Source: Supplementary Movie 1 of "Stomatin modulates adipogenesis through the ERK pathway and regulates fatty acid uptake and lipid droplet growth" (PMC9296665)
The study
The authors raise or lower stomatin, a lipid-raft protein, in mouse 3T3-L1 fibroblasts induced to become adipocyte-like cells, and in mice, and test what it does in fat-cell differentiation, fatty acid uptake and lipid droplets (the organelles that store fat).

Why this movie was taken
It is part of the work on lipid droplets in cells given extra stomatin. One live adipocyte-like 3T3-L1 cell transfected with human stomatin fused to RFP (hSTOM-RFP) is filmed. Left panel: transmitted light (the file description says phase contrast), in which lipid droplets are the round bodies. Right panel: fluorescence of the same field, shown in grey, reporting hSTOM-RFP. The black arrow, at matching positions in both panels, marks the place the authors follow. The printed clock is in h:min, from 00:00 to 02:05; 26 frames, so about 5 min apart if evenly spaced. There is no scale bar in the frames. No control cell is shown in this file.

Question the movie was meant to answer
How do the lipid droplets in such a cell behave over about two hours, especially at the arrow, and where is the stomatin signal meanwhile?

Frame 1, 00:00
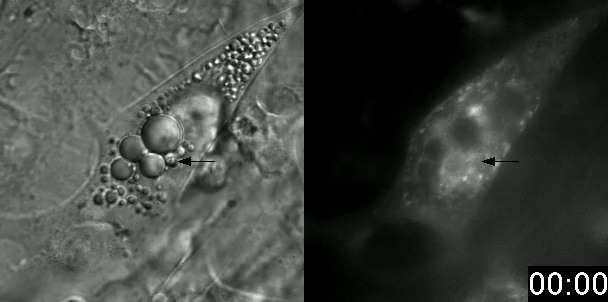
This fibroblast-derived cell stores fat as an adipocyte does, packing triacylglycerol into lipid droplets, each an oil core under a single phospholipid layer. Droplets are known to grow by local lipid synthesis, by coalescence, or by CIDE-protein-mediated transfer, in which a small droplet drains into a larger one through a contact site; lipolysis shrinks them. Stomatin is a cholesterol-binding, oligomerising protein inserted in membranes as a hairpin, and in other cells it is found at the plasma membrane, on late endosomes and on droplets. The movie can show whether touching droplets stay separate or merge while extra stomatin is present, though without a control it cannot assign the cause.

The cell is already well loaded but still multilocular. Four large droplets press together beside the pale oval nucleus, small ones surround them, and dozens more fill the tapering end. At the arrow, small droplets lie against one of the large ones, close enough for exchange or fusion. hSTOM-RFP is concentrated in a juxtanuclear patch around that site, with puncta there and along the cell margin, probably endosomal and plasma-membrane pools. Three large droplets exclude it from their cores, some with faint rims; out-of-focus light prevents assigning those rims to the droplet surface.

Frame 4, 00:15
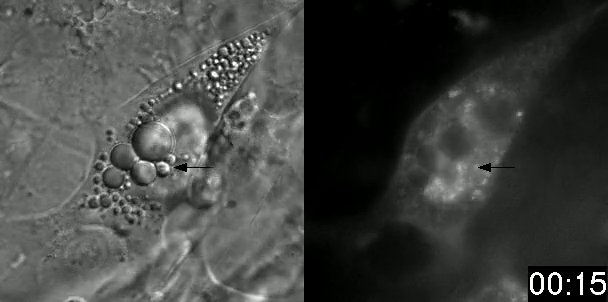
The small droplets at the arrow stay docked, and none has clearly merged in the first quarter hour. The arrowed body looks layered at 00:00, with a bright cap over a dark base, and more uniform by 00:15, but its outline is about as wide throughout, a little over half the width of its large neighbour. The change inside the outline is therefore probably refraction, as the droplet tilts or overlaps another in depth, rather than several droplets pooling their lipid. A smaller droplet sits against the largest droplet on the arrowed side and remains separate, so the site holds a ready pair of unequal droplets, the arrangement that favours net transfer from small to large when CIDE proteins open the contact.

The four large droplets stay separate and keep about the same size despite their close contact, so touching alone is not enough for rapid fusion; their phospholipid monolayers and coat proteins probably hold them apart. The small droplets elsewhere remain numerous, with no sign of wholesale lipolysis.

hSTOM-RFP puncta gather more densely in the juxtanuclear patch, especially on its side away from the nucleus, while the bright spot near the largest droplet fades. This suggests mobile, probably endosomal, carriers, although focus also varies. Signal lies near the arrowed droplet, but no distinct ring of stomatin marks its surface.

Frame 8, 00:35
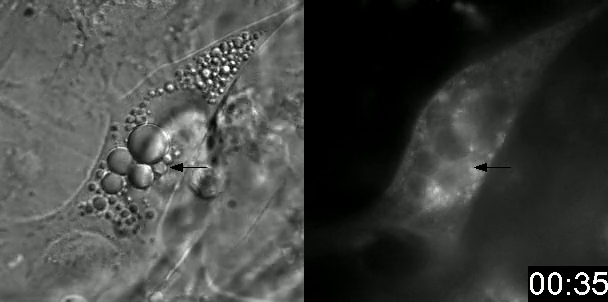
The arrowed droplet stays docked against its large neighbour without completing a merger. By 00:20 it has nestled into the cleft between that neighbour and the largest droplet. It then becomes fainter and less regular in outline, but does not clearly shrink, and neither big droplet visibly swells. Slow lipid transfer through a contact could be starting, but tilting beneath the large droplets or out of focus would look similar. With no measurable change in size, these contacts are probably limited by the droplets' surface coats. One small droplet also remains attached to the largest and appears to touch the arrowed droplet as well, keeping its own outline, and the four large droplets still keep their boundaries.

hSTOM-RFP puncta change position between successive frames, as mobile endosomal carriers would. Around 00:20–00:25 signal borders much of the large droplet beside the arrowed one, more clearly than before, then blurs by 00:35. This places stomatin-bearing membranes close to the contact site, but they could be packed vesicles rather than protein on the droplet monolayer.

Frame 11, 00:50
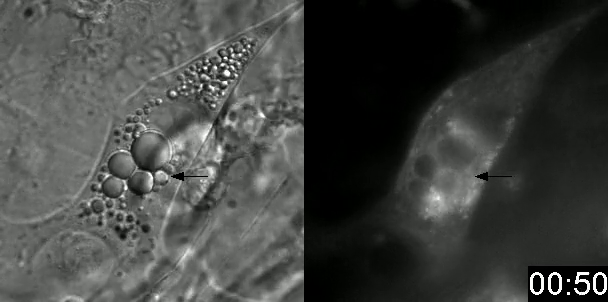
The arrowed droplet stays a separate body, so stable docking now looks more likely than ongoing transfer into its neighbours. Its outline is sharp again by 00:45–00:50 at roughly its earlier size, so the fading I noted before was probably tilt or focus rather than early lipid loss. It still sits in the cleft between the largest droplet and its neighbour, and the whole cluster shifts together, away from the tapering end, without coming apart. This suggests the droplets are held together by adhesion or the surrounding cytoskeleton, while their monolayers still block coalescence.

A few tiny droplets beside the largest one become harder to see, while another small one shows beneath the arrowed droplet; rearrangement in depth explains this as well as fusion does.

hSTOM-RFP again collects beside the largest droplet from 00:40, and its main patch becomes brighter and more compact by 00:50, perhaps as endosomal carriers cluster. The large droplets' cores still exclude it, and no ring of stomatin marks the arrowed droplet.

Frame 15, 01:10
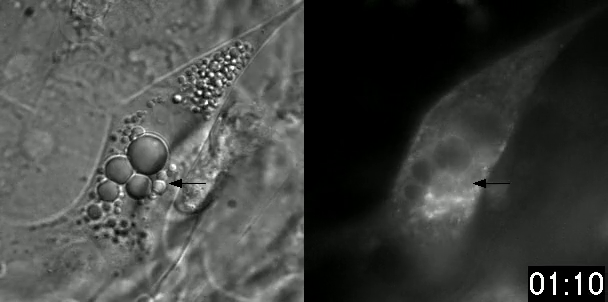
The arrowed droplet now sits in a small docked group rather than alone in the cleft, and every member is still a separate body. From 01:00 two smaller droplets sharpen between it and the largest droplet, with another beneath it. They probably rose into focus from places where dimmer bodies were already visible, which supports my earlier caution that the tiny droplets lost from view had not necessarily fused. The arrowed droplet looks slightly smaller at 01:10, too little to call transfer, and the four large droplets keep their sizes and borders. Contact lasting nearly an hour without merging suggests their monolayers remain stable.

hSTOM-RFP fades between the nucleus and the largest droplet, while the patch spreads into a granular band on the far side of the droplet cluster, as repositioned endosomal carriers might. A thin rim follows part of the largest droplet around 01:00–01:05, compatible with stomatin on or against its surface, but the arrowed droplet has no distinct ring.

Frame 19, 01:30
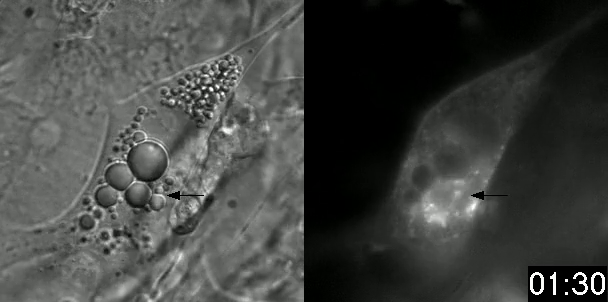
The smaller droplet wedged against the arrowed one begins to shrink, the first sign that lipid may be leaving it. It is about two-thirds as wide as the arrowed droplet at 01:15, presses flat against it by 01:20–01:25, and is nearer half as wide by 01:30, with its border still visible. The arrowed droplet meanwhile looks roughly a tenth wider than at 01:10, while its large neighbour hardly changes. Gradual loss beside a larger partner fits transfer through a contact, the route CIDE proteins open from small droplets to larger ones (PMC9989828), better than sudden coalescence, though sharper focus could add to the apparent gain.

The arrowed droplet also slides around its large neighbour, away from the largest droplet, carrying the wedged one with it. The tiny droplet beneath it turns dark but stays in the notch. The four large droplets keep their sizes and borders, so their contacts seem adhesive yet mobile. The tail's small droplets draw closer to the cluster as a pack, probably moved by the cytoskeleton or cell contraction.

hSTOM-RFP reorganises from a band into a broken ring around the large neighbour by 01:20–01:25, then into brighter clumps that reach the arrowed contact by 01:30. The uneven, granular border suggests carriers packed against the droplets more than a uniform monolayer coat, although some stomatin may lie on the surface.

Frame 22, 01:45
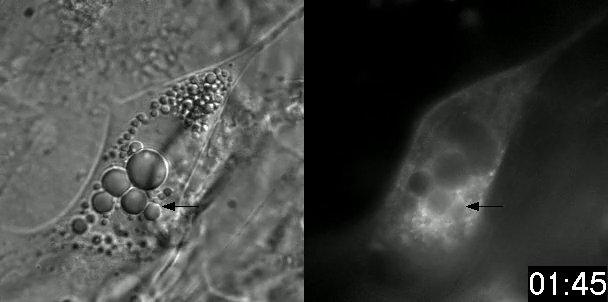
The wedged droplet keeps draining while it stays docked to the arrowed one. Its outline is still clear at 01:35, about half the arrowed droplet's width, and contracts to a small remnant of about 0.4 by 01:45. It loses height and width together with its far edge drawing in, which simple sliding behind its partner would not produce. A slightly larger dark droplet a short distance away keeps its size meanwhile, so the loss is not a general fading. The arrowed droplet stays round and at least as wide as at 01:30, consistent with receiving the lipid, although a donor this small would add only several per cent to its diameter. This behaves like slow contact-mediated transfer, probably CIDE-dependent in adipocytes, rather than abrupt coalescence. The four large droplets remain separate.

The cell also redistributes its small droplets around the nucleus. A gap separated the tail pack from those beside the largest droplet at 01:30; by 01:45 droplets trail from the pack in near single file along the nuclear edge and close it. Motor transport along microtubules could do this, as could the narrow space between nucleus and cell margin channelling droplets as the pack shifts.

The bright hSTOM-RFP clumps loosen into a broader granular patch around the large neighbour and arrowed site, consistent with dispersing carriers or altered focus. The arrowed droplet still lacks a distinct ring.

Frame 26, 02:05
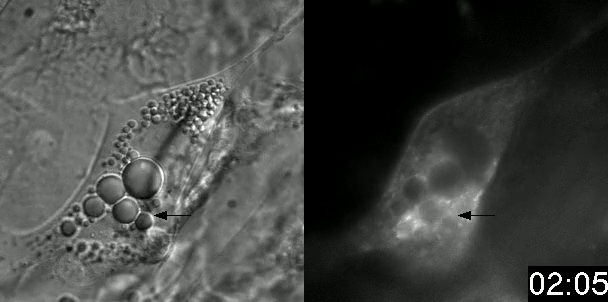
The wedged droplet gives up its last visible lipid: only a faint, narrower remnant lies against the arrowed droplet at 01:50, and no outline can be found by 01:55. The disappearance completes a shrinkage spread over about half an hour, so the small droplet has most likely been absorbed by the arrowed one, through slow transfer ending in fusion. Contact with other droplets leaves the recipient uncertain, and dark material in the cleft could hide a remnant. The arrowed droplet stays pressed against its large neighbour at about 0.63 of its width, slightly larger than before the loss; its darker interior from 01:55 is probably a change in height. The four large droplets still do not merge, so absorption here seems confined to small droplets, whose higher internal pressure would drive lipid into a larger partner.

Small droplets keep regrouping: the file along the nucleus bunches toward the largest droplet, and scattered ones beyond the cluster gather into a denser band, perhaps by transport or cell contraction.

hSTOM-RFP condenses into a brighter clump beside the large neighbour and persists between droplets and at the nearby cell margin, without a distinct ring on the arrowed droplet. Stomatin-rich membranes thus surround this contact zone, but the movie cannot show that they cause docking or fusion.

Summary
This fat-storing cell keeps triacylglycerol in many droplets, whose phospholipid monolayers and coat proteins normally resist coalescence. Droplets can still grow by fusion or by lipid transfer through contacts. The four large droplets stay pressed together from 00:00 to 02:05 without merging or clearly changing size. At the arrow, a medium droplet stays docked to a large neighbour, with little change in width over the first hour. A smaller companion, first seen against the largest droplet, becomes wedged against the arrowed one and then shrinks: about two-thirds of its width at 01:15, half at 01:30–01:35, a remnant at 01:45–01:50, and gone from view by 01:55. The arrowed droplet ends roughly a tenth wider, so absorption of the companion is the best reading, though focus contributes to the apparent gain. The tail's small droplets draw closer to the large cluster and file along the nucleus after 01:30. hSTOM-RFP, spread among puncta and a patch at 00:00, concentrates beyond the largest droplet, away from the nucleus, as a band at 01:10 and broken rings and clumps from 01:20.

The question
The movie largely answers what happens at the arrow: a small droplet drains into or fuses with the arrowed droplet between about 01:15 and 01:55. The slow, progressive shrinkage fits contact-mediated transfer better than instant coalescence; Cidec, a CIDE protein, is known to drive such small-to-large transfer through closely apposed monolayers (PMC9989828). Lipid itself is not labelled, so its flow is inferred, and the companion's other contacts leave the recipient less than certain. The arrowed droplet does not merge with its large neighbour. Stomatin-bearing membranes lie beside this contact throughout and surround it most clearly from 01:20 onward, without a distinct ring on the arrowed droplet. One cell without a control cannot show that stomatin causes any of this.

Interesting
First, the absorbed droplet lay in the stomatin-rich patch, while the tail pack shows little signal (01:10–02:05) and the large droplets touch without merging. Stomatin-rich endosomes may gather where droplets grow. Confidence is moderate in the pattern and low in any link, since thickness differs across the cell. Confocal stacks with perilipin, CIDEC and LAMP1 markers, and a lipid dye photobleached in one droplet, would test it.

Second, puncta along the cell margin become less conspicuous as the patch brightens (00:00 to about 01:35), then partly return by 02:05. Internalisation of surface stomatin, perhaps with fatty acid cargo, could explain the fall, but the return makes focus a strong alternative; new synthesis could brighten the patch. Confidence is low. Photoconvertible stomatin with an endocytosis inhibitor would distinguish them.

Third, the tail droplets retreat as a pack, shortening the distance from its tip to the largest droplet by about a fifth. A file of droplets along the nucleus, present at first, breaks by 01:10–01:30 and re-forms by 01:45, suggesting transport or contraction that brings small droplets toward large ones. The movement is clear; its mechanism is a guess. Microtubule labelling, with nocodazole or myosin II inhibition, would separate these, and mock-transfected cells would test whether stomatin matters.

